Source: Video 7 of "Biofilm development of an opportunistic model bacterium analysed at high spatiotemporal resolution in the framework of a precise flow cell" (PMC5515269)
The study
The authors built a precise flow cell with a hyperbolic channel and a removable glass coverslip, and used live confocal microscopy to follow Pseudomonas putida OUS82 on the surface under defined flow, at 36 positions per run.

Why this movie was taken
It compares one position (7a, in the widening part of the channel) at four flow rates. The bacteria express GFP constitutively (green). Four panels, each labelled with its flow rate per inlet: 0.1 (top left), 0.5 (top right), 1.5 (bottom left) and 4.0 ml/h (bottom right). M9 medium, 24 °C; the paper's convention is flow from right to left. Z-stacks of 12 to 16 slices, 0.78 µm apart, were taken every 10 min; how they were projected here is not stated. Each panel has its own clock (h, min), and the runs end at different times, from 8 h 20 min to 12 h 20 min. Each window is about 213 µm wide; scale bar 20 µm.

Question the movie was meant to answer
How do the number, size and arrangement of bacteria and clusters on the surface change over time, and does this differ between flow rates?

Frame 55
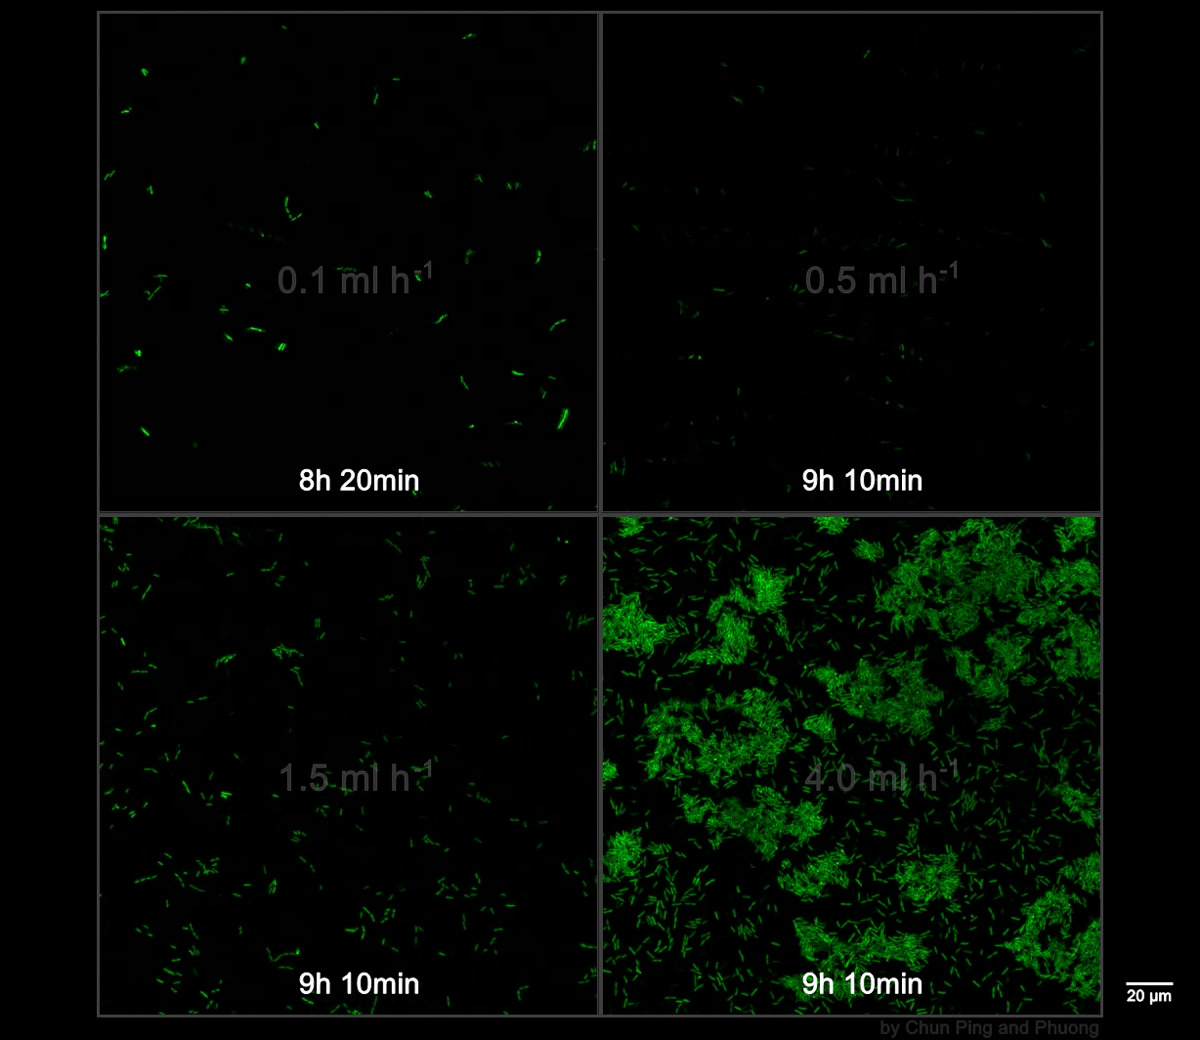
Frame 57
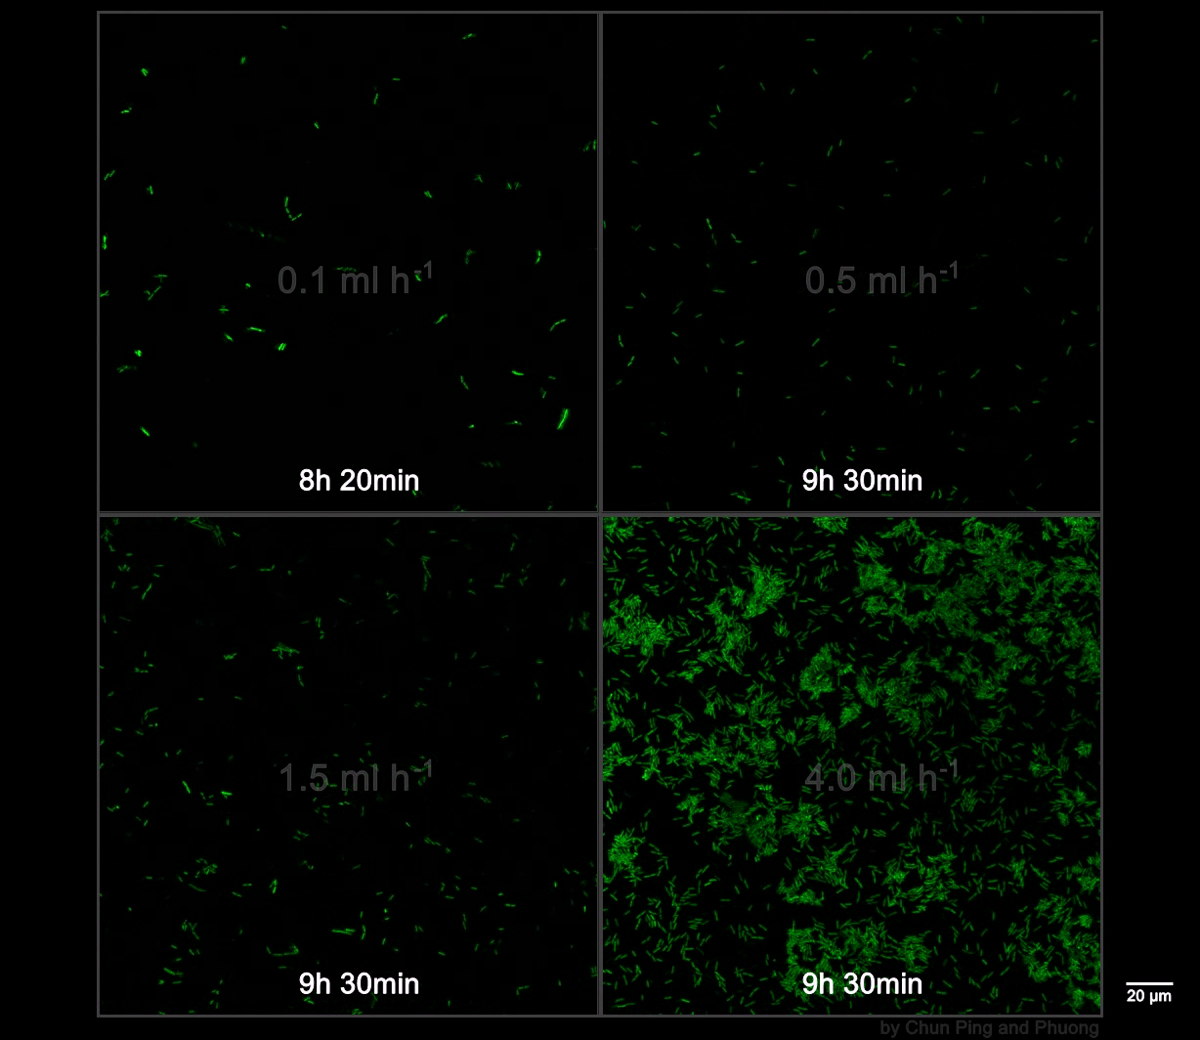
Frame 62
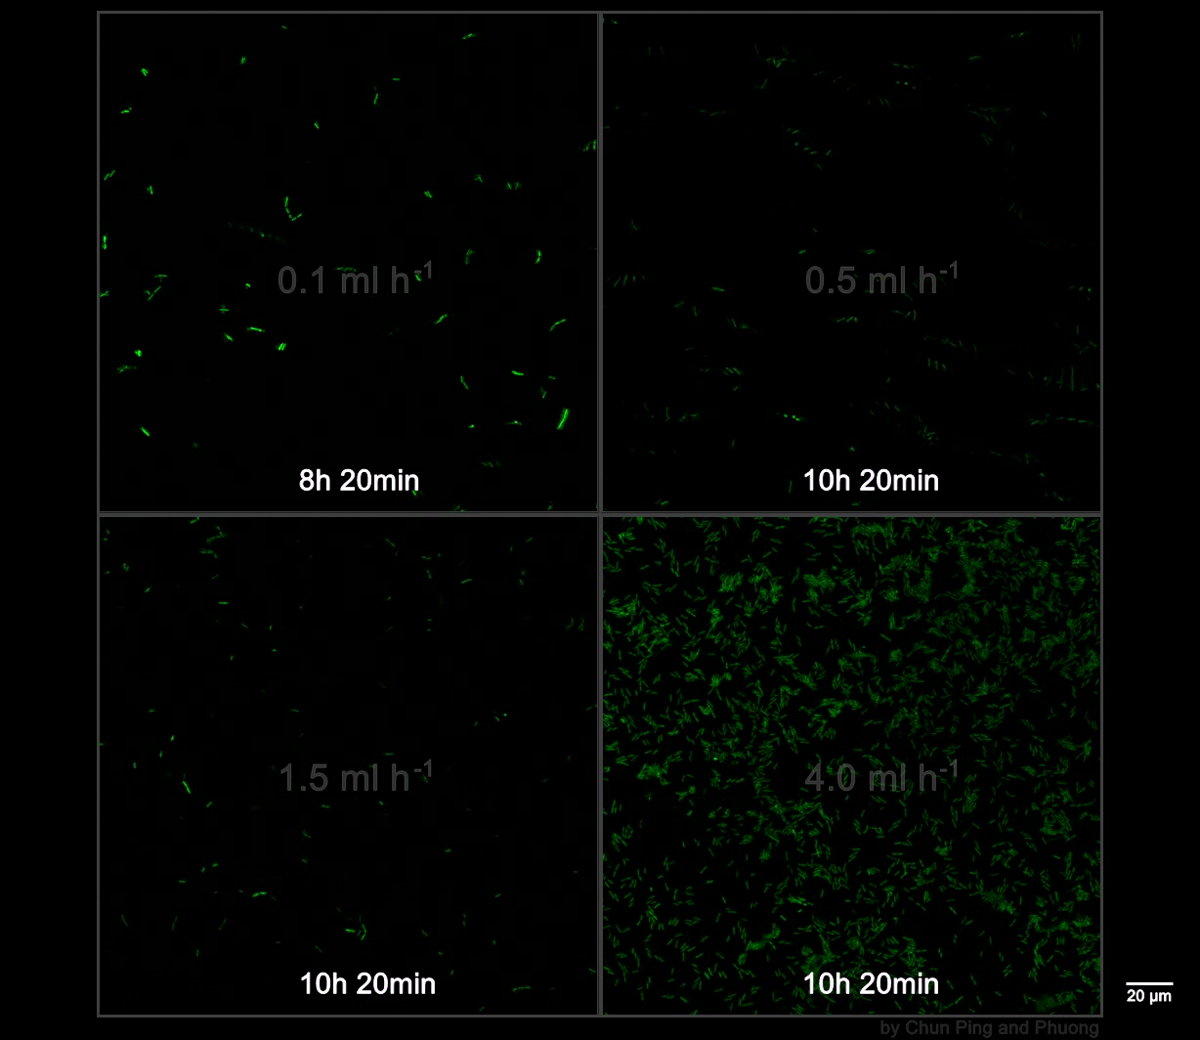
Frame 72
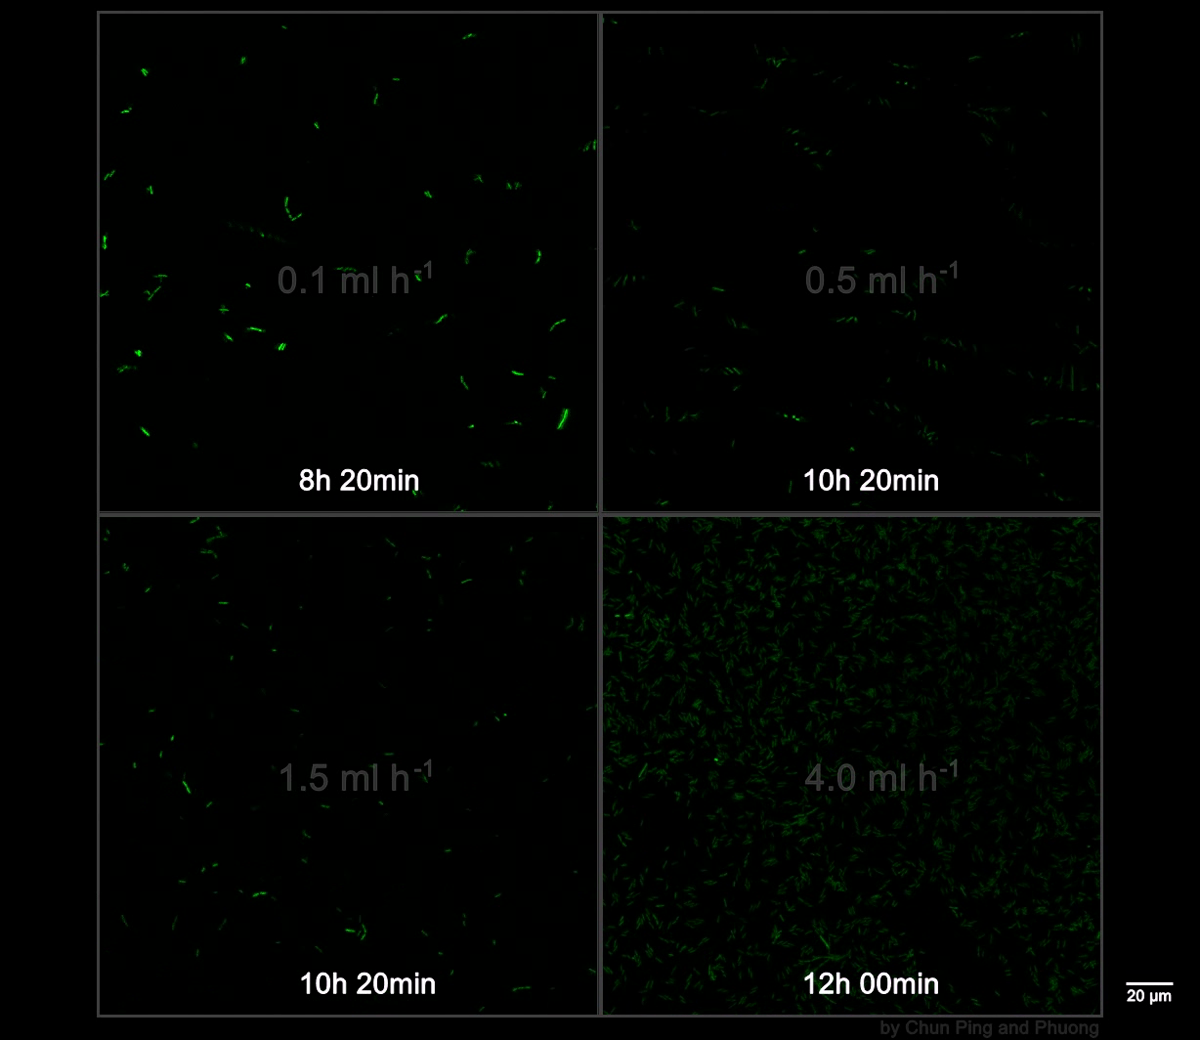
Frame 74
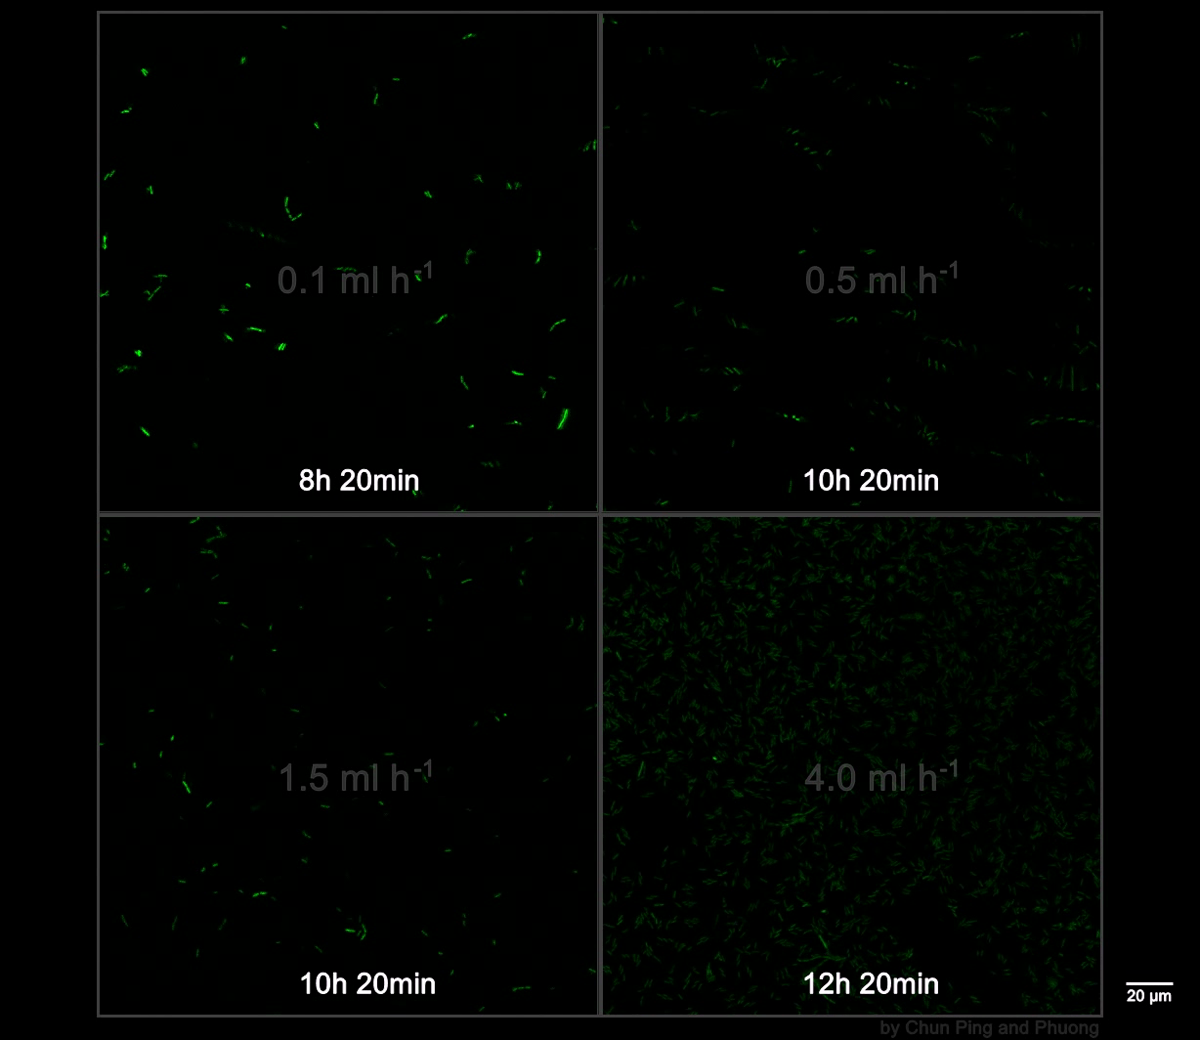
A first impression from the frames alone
Clones dissolve but a dense carpet of separate, firmly held rods stays on the glass. Seen: after 9h10 the clusters at 4.0 ml/h disappear, yet a fairly even layer of separate rods or small groups persists to the 12h20 clock, with most cells holding their places between images. The slower flows end nearly bare. Established: in P. putida, LapA supports surface attachment, and loss of LapA through LapG is linked to starvation dispersal. Inference: holding clone-mates and holding glass may fail separately, or released cells re-adhere once each is better supplied. One release switch acting equally on every cell would not easily leave this layer.

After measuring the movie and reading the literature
Bacteria carpet the glass after fast-flow dispersal
In the one run at the fastest flow, bare glass between dissolving clusters filled with separate bacteria within about half an hour and a dense, slowly fading layer, mostly still from one picture to the next, remained to the end, whereas the three slower flows ended almost bare.

First the limits. Only one run at 4.0 ml/h exists in the paper (Table 1, Figure 5g). Images are 10 min apart, so landing was never seen, and no repeat run, fast imaging or mutant can be tested here.

When a Pseudomonas putida biofilm disperses, nearly bare glass is expected. At 0.1, 0.5 and 1.5 ml/h that is what remains at position 7a, about 1% cover. At 4.0 ml/h the big clones dissolve, but a dense layer of rods and small groups persists to 12h50, about 15% of the area.

Across the chamber, the authors' plotted volumes support this. At 90, 120 and 150 min after the peak, 35 of 36 positions at 4.0 hold a larger share of peak than any position at a slower flow; position 1b does not. The share is still falling, from a median of 23% at 150 min to 11% at 225 min, so slow unfinished dispersal remains a partial explanation.

The layer is mostly not what clones left behind. Ground between clones held 1.2 objects per 1000 um2 just before release and 16.5 twenty minutes later, faster than division allows, then 15.6-21.0 for 3.5 h; former clone sites fell from 56% to 20% cover. Landing of released cells is the likeliest source. Creeping out from clones is not excluded.

Early on the layer turns over: only 16-27% of objects stay linked for 40 min from frames 53-55, and 3-10% to the end. So the first settlers are not shown to be the final holders. From 10h20, 88-94% are re-found in place after 10 min (controls near 10%), about 70% last 40 min against 17% or less at slower flows, and 96 of 231 last 140 min. Slower flows also receive settlers, and lose them.

The paper says all experiments ended in total dispersal. Its Videos 8a and 10 plot the 4.0 residue without comment; Figures 2-6 do not show it.

The first reader's idea that clone-mates and glass are released separately is weakened; the alternative offered, re-adhesion, fits better. LapA, LapG, nutrition and shear are untested, and flow is confounded with larger peak biomass. Quick re-attachment after dispersal is known in P. aeruginosa, as is incomplete dispersal. Held cells lose about half their brightness in the last 140 min; bleaching, focus and GFP loss cannot be separated. Imaging every few seconds in repeat 4.0 runs with matched biomass would decide.

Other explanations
1. Cells that never left, clones losing mutual cohesion but not glass grip: about 10% as main source. For: footprints keep about 20% cover. Against: most surviving area was nearly bare at frame 51.
2. Cells creeping out from clones without leaving the glass: about 20%. For: clones visibly loosen and cells rearrange for an hour. Against: rods appear over 3.4 um from clones within 10-20 min. The 10-min interval cannot separate this from landing.
3. Continual replacement by passing cells: likely before about 9h50 (early chains 0.16-0.27), under 10% as the main process after 10h20 (0.88-0.94 in place).
4. Slow dispersal not yet finished: about 35% as a contributor. For: volume keeps falling, median 23% of peak at +150 and 11% at +225 min; Video 4 cover, dimming included, falls 32% to 13% with a lowest position of 5.7%, inside the 1.5 range of 2.5-7.5%. Against: at +90, +120 and +150 min 35 of 36 positions exceed every slower-flow position.
5. Display, focus or bleaching creating the layer: under 5%. Dimming is real in the display; bleaching, uniform drift and GFP loss cannot be separated.
6. A run-specific event: about 20% as contributor. One run only; the 4.0 clock holds at 5h50 until 6h30, hours before release.
7. Cell-cell and cell-glass bonds failing separately at the molecular level: untested.

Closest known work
Nearest opened: PMC6344620 (passages). P. aeruginosa cells dispersed by NO re-attach within 15 min when iron is high, needing Psl. Same: quick re-adhesion of dispersed cells. Differs: species, chemical cues, biomass not tracked cells, no flow comparison.
Left as new: in one P. putida run at high flow, gap filling during release followed by retention that slower flows lack.
PMC5515269 (opened): the source; plots the residue, calls it total dispersal.
PMC8459498 (opened, passages): 12.2% of a P. aeruginosa biofilm stays after 4 days of starvation, partly genetic variants. Same: incomplete dispersal. Differs: non-leavers, days, no flow series.
PMC4309448 (opened, passages): single P. putida cells leave microcolonies and colonies collapse. Re-landing not in the passages read.
PMC5741744 (opened; only reference passages returned; abstract seen in search): stringent response, LapG and LapA release in P. putida.
PMC3856045 (search listing only, not opened): shear and planktonic yield in Pseudomonas sp. CT07.

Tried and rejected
Fixed threshold alone undercounts dim cells, so a contrast mask was added. Drift: under 1 px at 4.0. One-step chance overlap with the chain method is 0.20-0.32 in the dense panel, so multi-step chains were used. Shrinking cells: single-rod length 2.6-3.2 um, no shortening; blur limits it. Focus tilt: quadrants dim equally; uniform drift not excluded. My first Video 10 table counted time beyond the end of some runs as zero, including 0.1 at +150 min and the late 4.0 minimum; redone with run ends respected, and the earlier '1.4% or less' comparison is withdrawn. Corrected slower-flow maxima: 11.1%, 9.1% and 7.6% at +90, +120, +150 min. Not runnable: imaging every few seconds, a repeat 4.0 run, mutants.

